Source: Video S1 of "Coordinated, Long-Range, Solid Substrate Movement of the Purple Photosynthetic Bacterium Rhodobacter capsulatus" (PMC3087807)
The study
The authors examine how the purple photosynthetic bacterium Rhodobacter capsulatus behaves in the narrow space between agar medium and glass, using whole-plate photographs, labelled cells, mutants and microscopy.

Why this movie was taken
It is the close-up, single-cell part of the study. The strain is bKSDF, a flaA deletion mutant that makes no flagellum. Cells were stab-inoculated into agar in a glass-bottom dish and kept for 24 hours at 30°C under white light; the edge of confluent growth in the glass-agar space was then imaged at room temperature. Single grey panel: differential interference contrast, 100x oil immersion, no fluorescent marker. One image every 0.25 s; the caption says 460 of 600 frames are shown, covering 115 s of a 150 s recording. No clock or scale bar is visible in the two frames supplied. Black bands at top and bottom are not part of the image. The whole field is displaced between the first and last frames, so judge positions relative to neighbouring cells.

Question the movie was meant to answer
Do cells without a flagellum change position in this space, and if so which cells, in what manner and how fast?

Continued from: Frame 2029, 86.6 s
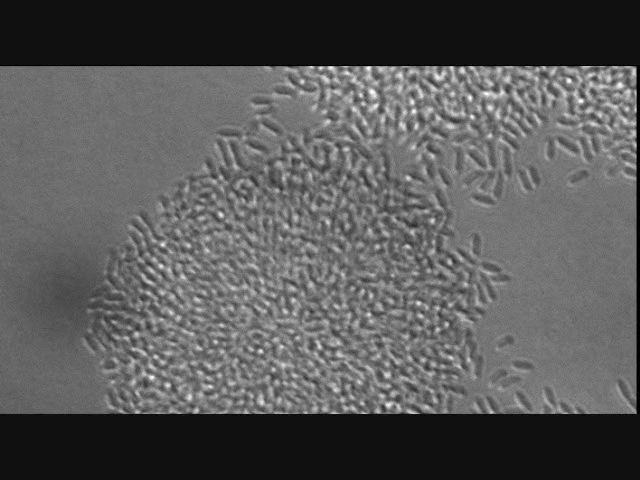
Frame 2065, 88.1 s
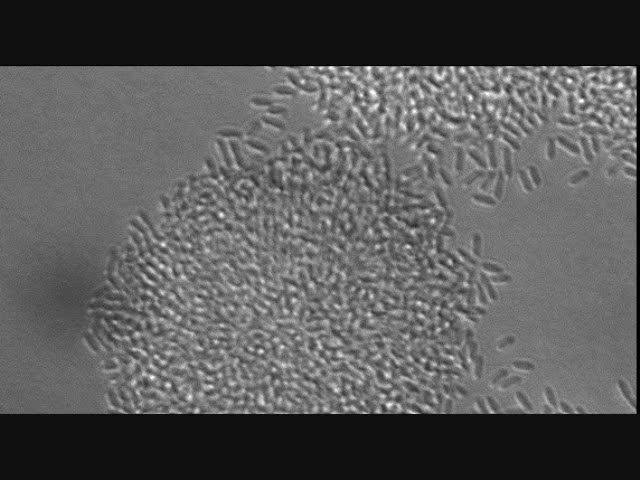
Two neighbouring cells in the loose chain linking the masses, opposite the fan, probably rearrange again, and so does a rod at the junction gap, while the rest of the margin holds still. In the chain, the rod that had looked shortened now shows a full, flat outline, with its centre closer to the enclosed clear pocket. The rod below, which swung earlier, turns slightly flatter, so the two lie nearly parallel. The flat rods above them keep their places, ruling out flow or a stage shift. Recovery of full length supports the earlier idea that this cell had been tilted and has now lain down, though focus could add to that look. At the lower edge of the gap, where a rod had turned shallow, a flat outline now lies farther into the gap, probably that cell or one beside it.

That the same chain pair moves again suggests that they are mechanically coupled, by contact or perhaps by pili. The whole field jumps slightly and then dims from about 86.9 to 88.0 s, an illumination or exposure change that hides the paths and speeds and may mark a cut.

The fan and isolated cells rest. Clearer curved outlines on the larger mass's flank appear alongside changed texture, so refocusing is the likelier cause.

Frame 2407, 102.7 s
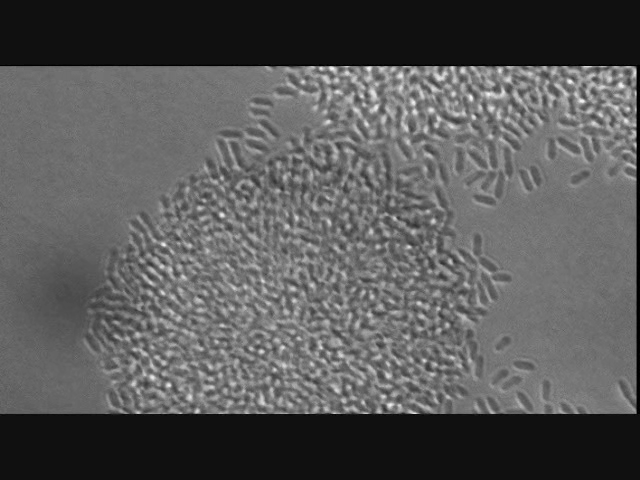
Several margin cells rearrange individually, after a rest that lasts until about 94 s. In the chain opposite the fan, the upper cell of the mobile pair slides back outward by about three quarters of a body length between about 96 and 101 s, to lie parallel beneath a flat rod that keeps its place. The field does not jump during this slide, so its slow pace, about 0.3 µm/s for a 2 µm cell, is real. Over the same seconds its partner turns steeper by about 20°, and a dim, probably tilted rod below them becomes sharp and flat as it settles in line with the shoulder. Three neighbours changing together strengthens mechanical coupling, but the reversal makes steady one-way pulling unlikely; opposed pulls, contact forces or jostling could all reverse a cell.

At a small jump near 94.4 s, where frames may be cut, another rod appears in the upper part of the junction gap, probably having entered from the smaller mass. It then turns steeper and drifts farther into the gap by 102.7 s, so it is a real cell and not just a focus effect. In the long-stable fan, two rods turn by 10–15° at that jump while the others hold, so resting cells can become mobile again.

At the lower edge, one loose rod turns upright and slides slightly away from its neighbours toward the isolated cells. Other isolated cells mostly rest.

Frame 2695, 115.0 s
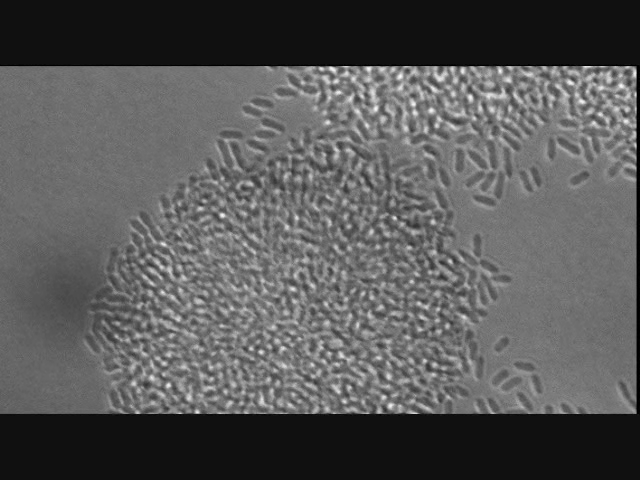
Individual margin cells keep rearranging while their neighbours rest, and some moves reverse earlier ones while others continue. At the junction, the rod in the upper gap swings nearly upright and draws in beside the larger mass by about 105 s, then fades by about 107 s and leaves the space clear. It last lay farther from the smaller mass than where it entered, so it probably tipped, left the focal plane or merged with the larger mass rather than sliding back. In the chain opposite the fan, the upper cell of the mobile pair slips about a third of a body length farther outward, out of register with the rod beside it. Near 114.7 s its partner turns back flatter by about 20° and shifts toward the clear pocket by roughly a fifth of a body length. The lower-edge rod does not return: it keeps going, mainly between 110 and 114 s, by about half a body length toward the isolated rod, and tilts as it nears it.

Stop-and-go steps, some reversed and some continued, suit intermittent pulls, perhaps by type IV pili, or contact forces better than steady gliding. The fan and most isolated cells hold still, so flow is unlikely. The film thus supports flagellum-independent displacement by a changing minority, mostly in steps of a quarter to two body lengths and often near neighbours. It does not show the motor, and probable cuts leave some speeds uncertain.

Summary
*R. capsulatus* cells lacking flagella lie as single-layer rods around two crowded masses between agar and glass. Most margin cells rest, probably held to a surface, while a changing few shift by a quarter to two body lengths and stop. A junction rod slid at about 1–6 s and again at 12–14 s, turning the cell ahead of it. A rod left the gap near 41.5 s, and between 46 and 59 s two bridge rods appear to have changed places. From 76 s a rod slid out from between the masses and probably joined the chain opposite the fan, where two or three neighbours then rearranged repeatedly. Several moves reversed, with no common direction, but one rod at the lower edge kept advancing from about 67 s to the end. This fits intermittent pulls, perhaps by type IV pili, but pushing or jostling could contribute, and no motor is visible. Sixteen whole-field jumps, most of them coming with refocusing, probably mark the missing frames, on average about 2 s each if all are cuts. Rearrangement inside the masses is unreadable.

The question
Largely answered for position and manner, partly for speed. Cells without a flagellum do change position: tracked rods slide by up to about one and a half body lengths in unbroken stretches, while still isolated cells nearby vary by about a hundredth of a length. The movers are a minority, mostly margin or loose cells near neighbours. They move in short slides and pivots separated by rests. Unbroken slides ran at about 0.35 body lengths per second (1.5–6 s), 0.6 (57–58 s, briefly 0.9), 0.5 (78–79 s) and 0.15 (96–101 s), or roughly 0.3–1.3 µm/s, briefly near 2, if a rod is 2 µm long. In *Pseudomonas*, pilus-driven crawling has been resolved from 0.01 to 3 µm/s (PMC4263163). Another alphaproteobacterium, *Liberibacter*, twitches with Tad pili (PMC8513845). Without a pilus mutant or dead-cell control, active pulling is not proven here.

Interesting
First, a star-shaped cluster on the larger mass's margin persists to the end, with several rods converging on one point, although individual rods turned at about 7, 9 and 94 s. Some other alphaproteobacteria form rosettes through adhesive polysaccharide at the pole (PMC4641667), so these cells may be stuck by their poles. The persistence is clear, the adhesive a guess. Polysaccharide-binding lectins and adhesin mutants could test it.

Second, neighbours often move together: the rod turned at 12 s as another drew level, the exchange at 46–59 s, and the chain pair at about 84, 88 and 96–101 s. This could mean coupling by contact, matrix or pili; confidence is moderate. Uncut tracking of many pairs at different separations, in wild-type and pilus-mutant cells, would show whether coupling extends beyond contact.

Third, one small isolated rod sits almost fixed for many seconds, then turns and wanders in bouts, moving out by about half its length and back at 55–63 s. It may be tethered and intermittently released, which is fairly likely. Comparing its fluctuations with those of killed or energy-depleted cells would separate Brownian motion from active pulling.

